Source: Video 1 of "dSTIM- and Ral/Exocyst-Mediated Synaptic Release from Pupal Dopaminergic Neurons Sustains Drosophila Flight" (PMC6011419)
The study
The authors ask whether store-operated calcium entry (the calcium sensor dSTIM), the small GTPase Ral and the exocyst complex play a part in vesicle release from pupal neurons and in adult flight.

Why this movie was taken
It illustrates the assay for synaptic release in an intact brain. A brain from a 48-72 h old pupa, dissected and embedded in agarose in saline (HL3), expresses synaptopHluorin (spH) in dopaminergic neurons under TH-GAL4. spH sits on synaptic vesicles, is quenched in acid and fluoresces when vesicles fuse with the presynaptic membrane. The caption places the signal in the mushroom body. No knockdown is mentioned, so this is probably a control brain. spH is shown in false colour (apparently blue low, red high) over a grey image of the brain. Single panel; stacks every 4 s, shown as maximum projections according to the methods; printed clock 0 to 636 s; no scale bar. A gray flash marks addition of HL3 (mock), a red flash addition of 70 mM KCl (depolarizing); the analysis windows begin at 60 s and 300 s respectively.

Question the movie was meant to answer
Does spH fluorescence change after each addition, and if so where, when and by how much?

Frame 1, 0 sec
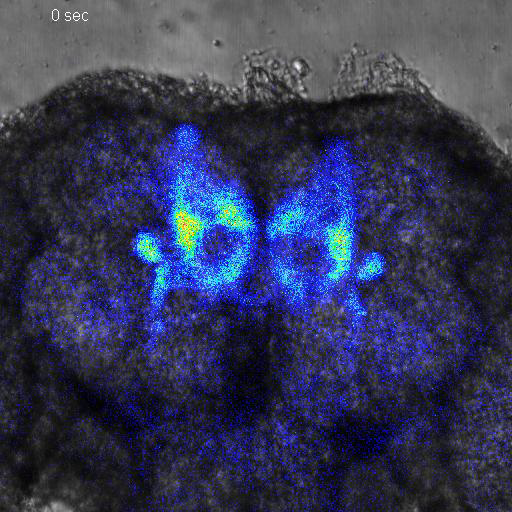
This brain is at rest, and its dopaminergic terminals already show a patterned baseline of spH before anything is added. Dopaminergic neurons send axons into the mushroom body, where they release dopamine onto the lobes formed by Kenyon cell axons. In a terminal, a proton pump acidifies the vesicles, and calcium entering during depolarization drives SNARE-mediated fusion. Fusion exposes the lumenal pHluorin to neutral saline and it brightens; endocytosis and reacidification dim it again. The signal therefore reports the balance of fusion and retrieval, not dopamine itself.

spH marks a roughly mirror-image pattern: on each side of the midline, a tapering dorsal projection, probably the vertical lobe, joins a ring-like neuropil around a dim core, with a smaller lateral patch and a thin ventral extension. The strongest patches lie on the lateral side of each ring. This resting signal probably combines spH already on the plasma membrane, incompletely quenched vesicles and some spontaneous release. One hemisphere is brighter, which could reflect expression or tissue depth as easily as activity.

HL3 will test whether adding fluid alone disturbs the terminals; 70 mM KCl should depolarize them and open voltage-gated calcium channels. Only change from each region's own baseline will speak to release.

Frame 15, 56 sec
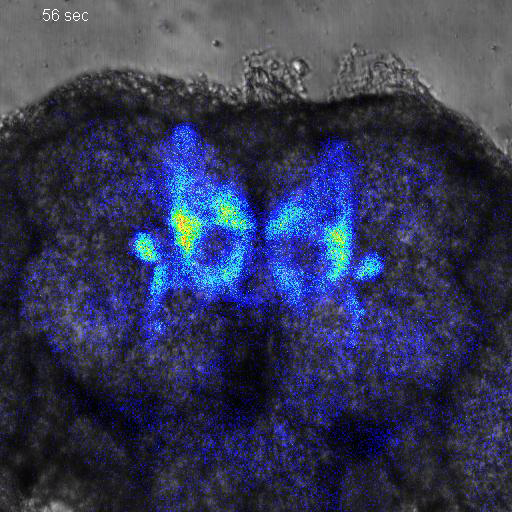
The dopaminergic terminals stay at rest through this first minute: spH holds the same level and pattern in the lobes, the rings and the lateral patches, with no change larger than the flicker between neighbouring time points. At these terminals, any spontaneous fusion is probably matched by endocytosis and reacidification. A largely static pool of spH on the plasma membrane would look just as steady, so a flat baseline does not show how fast vesicles are cycling.

The lateral side of each ring remains the strongest region, and the difference between hemispheres persists. That steadiness fits a lasting difference in expression, terminal density or depth better than a passing burst of activity, although sustained release is not excluded. There is also no obvious loss of signal from bleaching, so each region has a usable reference just before the HL3 window opens.

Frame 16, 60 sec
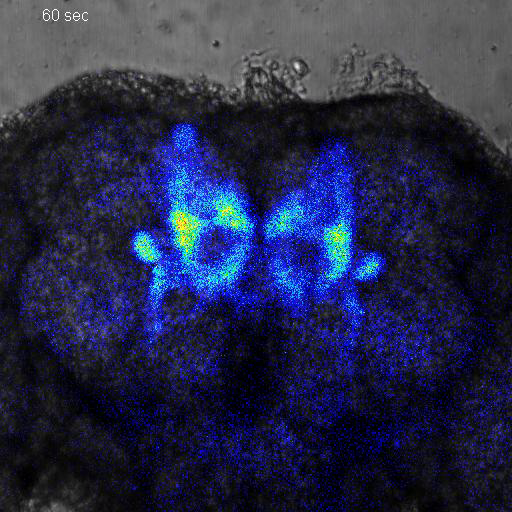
The dopaminergic terminals show no release response as the HL3 window opens. spH keeps its resting level and pattern in the vertical lobes, rings and lateral patches, and the small differences along the ring edges and ventral extensions are no larger than the earlier flicker. Fusion and retrieval therefore still appear balanced, or most of the visible spH is a static surface pool.

The surrounding brain tissue darkens in the grey image while the spH-rich terminals do not, so this is a change in transmitted light, perhaps from disturbed fluid above the brain, rather than vesicle reacidification. The brain also stays in place, so each terminal field can still be compared with its own baseline.

One time point is too early to call the mock addition ineffective: fluid must mix and pass through agarose and tissue, and this frame does not itself show the addition flash. HL3 matches the existing bath, so a later rise would point to mechanical disturbance rather than depolarization by potassium.

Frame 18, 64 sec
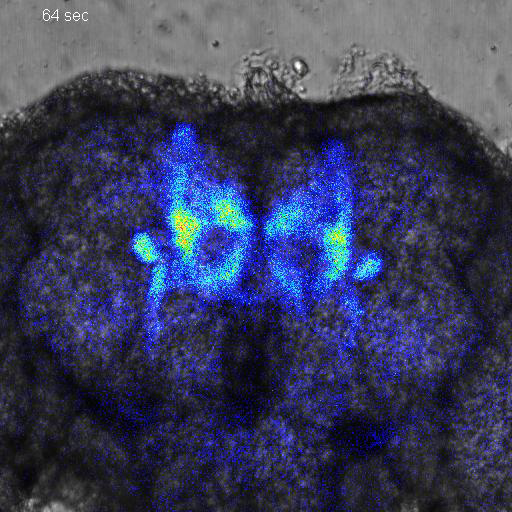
The dopaminergic terminals still show no release response four seconds into the HL3 window. spH holds its level in the vertical lobes, the lateral sides of the rings and the lateral patches, and the slightly stronger signal along parts of the ring and lobe edges is within the earlier flicker. If the fluid has reached the terminals, its arrival has not tipped the balance of fusion and retrieval. That is what an unchanged ionic environment predicts, since HL3 brings no extra potassium to depolarize the membrane and open calcium channels.

The grey image of the tissue and bath has brightened again while spH has not followed, which supports the earlier reading of a brief optical disturbance, probably from adding fluid. The terminal fields keep almost the same position, so any mechanical jolt was small. A slower response remains possible, because fluid may still be moving through the agarose.

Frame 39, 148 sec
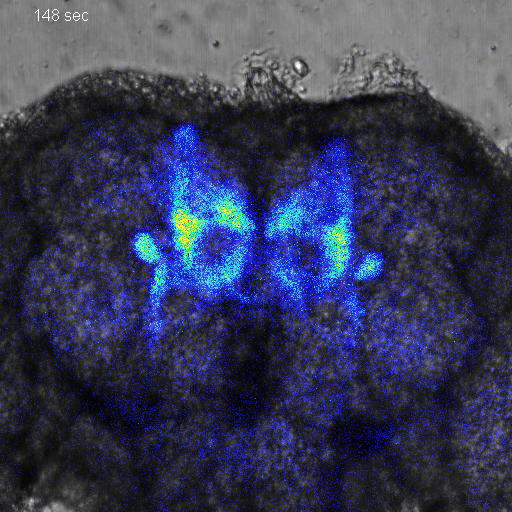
The dopaminergic terminals remain at rest almost 90 seconds into the HL3 window. spH stays near baseline in the vertical lobes, rings and lateral patches, and small shifts along the ring edges come and go like the earlier flicker. This weakens the possibility of a slow mock response left open at 64 seconds: neither a delayed rise nor a jump followed by reacidification is apparent.

Without extra potassium, the membrane potential probably stays too negative to open many more voltage-gated calcium channels, so fusion does not outpace retrieval. Any mechanical disturbance was evidently too weak to produce visible net release, although small or local events could be lost in the noise and the maximum projection.

The terminals also show no clear progressive dimming, so bleaching or net retrieval of surface spH is slight at most. Stability alone cannot show that these vesicles are ready to fuse; the potassium challenge must test that.

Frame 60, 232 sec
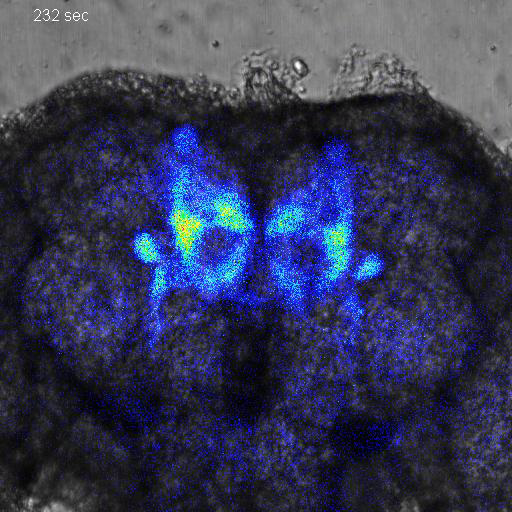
The dopaminergic terminals stay at their resting level to nearly three minutes into the HL3 window. spH keeps its ranking across regions, strongest on the lateral side of each ring, then the rest of the ring and the lateral patches, and weakest at the tips of the vertical lobes. No region drifts beyond its earlier flicker. In many preparations, pHluorin that has entered vesicles is retrieved and reacidified within tens of seconds, so a brief mock-evoked burst could have decayed by now, but none appeared along the way.

The sparse, weak signal in the tissue ventral to the rings may be slightly thinner than before. It lies near the display floor, so slight bleaching of autofluorescence or noise explains this better than vesicle retrieval, especially as the terminals hold steady.

The mock addition therefore leaves a stable reference. A clear rise after KCl would be hard to blame on fluid addition alone.

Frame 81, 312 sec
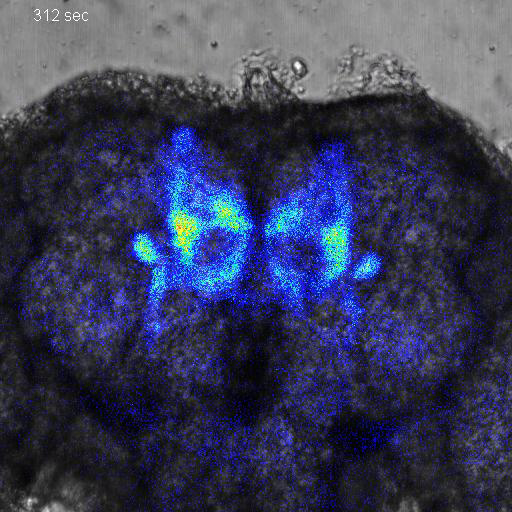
The dopaminergic terminals have not visibly responded 12 seconds into the KCl window. spH keeps its resting pattern, and the slightly hotter spots on the lateral side of the brighter hemisphere's ring stay within the flicker already seen before 300 seconds. A genuine depolarization should also lift the vertical lobes, the rest of the ring and the lateral patches, and they remain flat.

The grey tissue and bath darken briefly at 300 seconds, as they did at 60, which supports the idea that each dimming accompanies fluid addition. The brain then sits only marginally displaced, so the terminals remain comparable with their own baseline.

Once potassium reaches a terminal, calcium channel opening and fusion take milliseconds, so the lag probably reflects delivery. Potassium must diffuse through agarose, the glial barrier around the brain and the neuropil, which can take tens of seconds or longer. Weak early fusion balanced by retrieval would look the same, so this is not yet a failure to release.

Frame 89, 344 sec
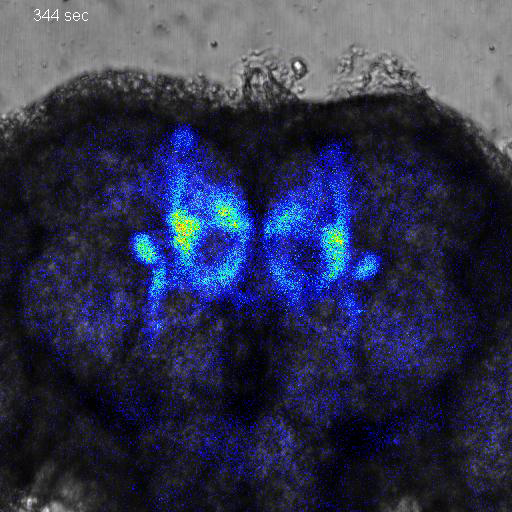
The dopaminergic terminals still show no net release 44 seconds into the KCl window; if anything, their visible spH sags. The lateral sides of both rings hold within about 1% of their pre-KCl level, with hot spots that only flicker. The vertical lobes have dropped by roughly 9%, parts of the ring by about 5%, and the weak signal outside the mushroom body by roughly 10%.

The brain tissue has meanwhile darkened steadily in transmitted light since about 316 seconds, by roughly a fifth to a third, while the bath barely changes. No comparable darkening followed HL3, so this is probably an effect of high potassium rather than of adding fluid. Tissue and weak spH dim together, so an optical change explains the sag better than vesicle retrieval. Depolarization and cell swelling alter light scattering in mammalian brain slices (PMC3430631); that glia or neurons swell here is a guess.

If so, potassium has begun to act on the tissue but has not yet driven visible fusion deep in the neuropil. The delay is far beyond the milliseconds fusion needs after calcium entry. Slow delivery past the glial barrier remains the simplest explanation, though weak fusion balanced by retrieval or masked by the dimming could also keep spH from rising.

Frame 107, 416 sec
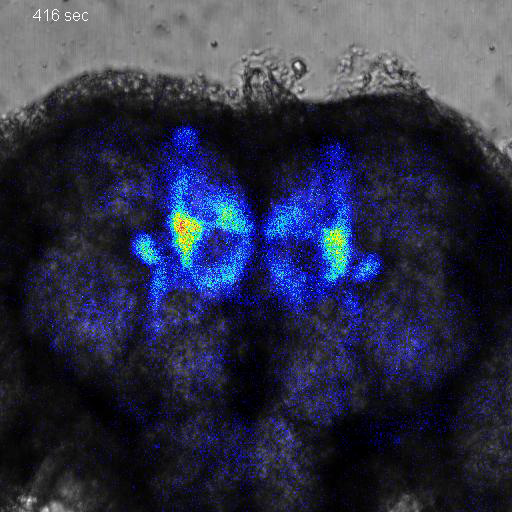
The dopaminergic terminals now give their first clear response to potassium. spH starts up at about 352-356 seconds, is halfway up near 360 and peaks between 364 and 380. Fusion has probably outpaced retrieval as potassium depolarized the terminals and calcium channels opened.

The climb is nearly simultaneous across the mushroom body but unequal. The lateral side of both rings, at the base of the vertical lobes, gains most, some 35-40% over its pre-KCl level if the false-color scale is linear. The medial and lower ring and the lateral patches gain about 10-17% for only 10-20 seconds, and the vertical lobes do little more than regain the signal they had just lost.

The fields then part. By 416 seconds the lateral ring fields ease but keep about 15% above their pre-KCl level, while the rest of the ring, the lateral patches and the vertical lobes sink about 10-20% below theirs and the ventral extensions further. Endocytosis with reacidification, or waning calcium entry, could end the peak. The fall below rest is shared by weak signal outside the mushroom body, so an optical or focal change probably contributes to it. It would hide part of any retained spH, but cannot by itself brighten one field while its neighbors dim unless the focus has shifted toward that field. The more sharply wedge-shaped lateral fields keep that possibility open, although movement in the plane is slight.

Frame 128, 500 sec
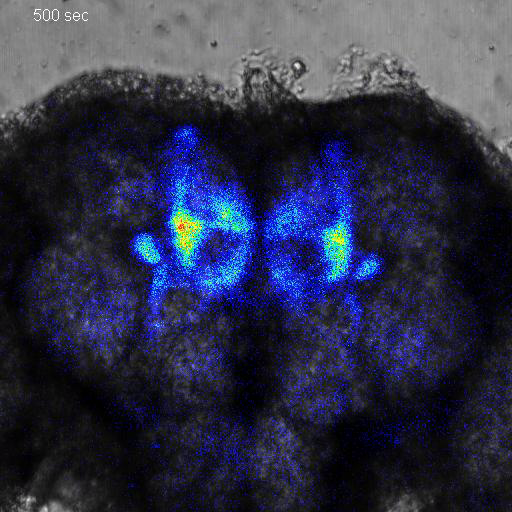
The dopaminergic terminals have settled into a near-plateau rather than mounting a second or spreading wave of release. spH on the lateral side of both rings stays within a few percent of its 416-second level, still about 10-15% above its pre-KCl level, with hot spots that only flicker. The partial decline after the earlier peak has therefore largely stopped.

Nothing shows potassium being washed out, so the terminals are probably still depolarized. A slow, calcium-driven fusion matched by endocytosis and reacidification would hold spH steady, but so would release that has nearly stopped, leaving some spH stranded on the surface. This signal cannot separate the two.

The rest of the ring, the vertical lobes and the lateral patches also hold, but at levels well below rest, and the weak signal outside the mushroom body stays low with them. Whatever dimmed them after the peak is lasting. Vesicle retrieval alone would hardly act so widely and then stop everywhere; a lasting change in tissue optics or focus is more likely. The retained gain of the lateral fields therefore stands out from their neighbors, though a focal shift is still open.

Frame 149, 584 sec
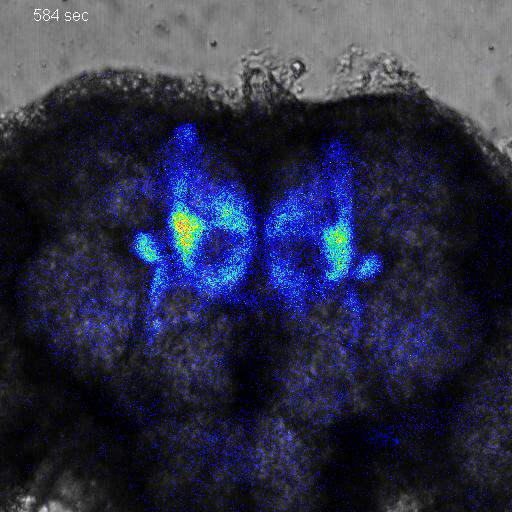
The dopaminergic terminals are drifting slowly downward, with no second wave of release. Between 500 and 584 seconds spH on the lateral side of both rings loses about 6-8% of its pre-KCl level, and the medial and lower ring of both hemispheres lose a similar or slightly smaller amount. The vertical lobes slip by a few percent, while the lateral patches hold. The plateau described at 500 seconds was therefore not quite flat, and this loss is clearly larger than the flicker.

Endocytosis and reacidification may now slightly outpace fusion, as calcium channels inactivate or release-ready vesicles run down under what is probably continued depolarization. However, the medial and lower ring kept no gain after KCl, so their fading is not simply recovery from evoked release. A loss of similar size in fields with and without retained spH points to a shared cause, such as bleaching or a small focal shift, although there was little bleaching before KCl. The lateral fields still sit about 5-7% above their pre-KCl level. The slow time course fits a waning response, but it cannot separate retrieval from these optical losses.

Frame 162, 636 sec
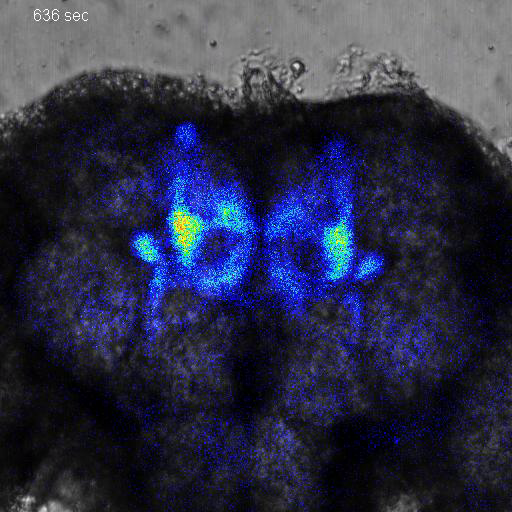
The dopaminergic terminals end the recording near a steady level, with no late wave of release. spH on the lateral side of both rings only flickers between 584 and 636 seconds, the lateral patches hold, and the other fields slip by no more than a percent or two, so the slow decline seen at 584 seconds has nearly stopped. Fusion and retrieval may again be balanced, or fusion may have largely stopped with some spH left on the surface.

The dimmer hemisphere's ring keeps its form and its dim core keeps its size, so no further tissue or focal shift is evident in this last minute.

Over the whole experiment, HL3 evoked no visible response. About a minute into the KCl window spH rose briefly across most of the mushroom body and most strongly on the lateral side of both rings. The lateral fields end slightly above their pre-KCl level, by roughly 3-7%, while most of the other fields end about 10-25% below theirs. This is consistent with depolarization-evoked release on top of a lasting dimming of the preparation. The dimming, probably optical, keeps the size of the response uncertain in every field.

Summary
Dopaminergic terminals package transmitter in acidic vesicles. Depolarization admits calcium, vesicles fuse, and their spH brightens until endocytosis and reacidification quench it again, so the signal reports the balance of fusion and retrieval. At rest (0-56 s), the terminals showed a steady, patterned baseline, strongest on the lateral side of each ring-like neuropil. HL3 left that balance unchanged from 60 s to 232 s, apart from a brief dimming of the grey image. After KCl the tissue darkened steadily from about 316 to 352 s and weaker spH fields sagged by 5-10%, with no sign of release. From about 352-356 s spH rose across most of the mushroom body and peaked at 364-380 s, most strongly on the lateral side of both rings. By 416 s those fields kept about 15% above their pre-KCl level while their neighbors had fallen 10-20% below theirs. All held to about 500 s, then most drifted down by a few percent to 584 s. Slow potassium delivery probably explains the delay, and retrieval or waning calcium entry the end of the peak. The lasting dimming elsewhere is probably at least partly optical or focal.

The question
The movie answers this partly. HL3 produced no visible spH rise (60, 64, 148 and 232 s), so fluid addition alone does not evoke detectable net release. After KCl, spH was halfway up by about 360 s, a minute into the window. If the false-color scale is linear, the lateral side of both rings peaked 35-40% above its pre-KCl level, the rest of the ring and the lateral patches about 10-17%, and the vertical lobes hardly above baseline. Comparing 312 with 416 s shows what remained: hotter, wedge-shaped lateral fields among dimmer neighbors. By 636 s the lateral fields were close to their appearance at 0 s, but most other fields were 10-25% below their pre-KCl level. These are display values in maximum projections, not calibrated ΔF/F. The shared dimming, one brain and no release-blocked control leave depolarization-evoked fusion probable, not proven.

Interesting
1. The rise was broad and nearly simultaneous, but only the lateral ring fields, which also had the highest baseline, kept a gain. They lie at the base of the vertical lobes, perhaps near the γ1 and γ2α′1 compartments that PPL1 dopaminergic neurons supply (PMC4273437). These terminals may hold more releasable vesicles or retrieve them more slowly; a focal shift toward them is the alternative. Confidence is good for the pattern, low for the cause. Normalizing to total spH, unquenched with ammonium chloride, and adding a calcium indicator and lobe markers would separate these.

2. The response was late and partly reversed while potassium was probably still present. Slow diffusion, then retrieval or calcium channel inactivation, could explain this. Confidence is good for the timing, low for the cause. A dye or voltage reporter would time delivery; bafilomycin, which blocks reacidification, would show whether fusion continues.

3. The tissue began to darken about 35 s before spH rose, and did not do so after HL3. Weak signal outside the mushroom body thinned and stayed about 20% low to 636 s. Potassium-driven swelling of glia or neurons might change light scattering or focus, and the darkening could mark potassium's arrival. Confidence is good for the change, low for swelling. A stable second fluorophore, glial membrane labelling and calcium-free high potassium would test whether it is independent of release.

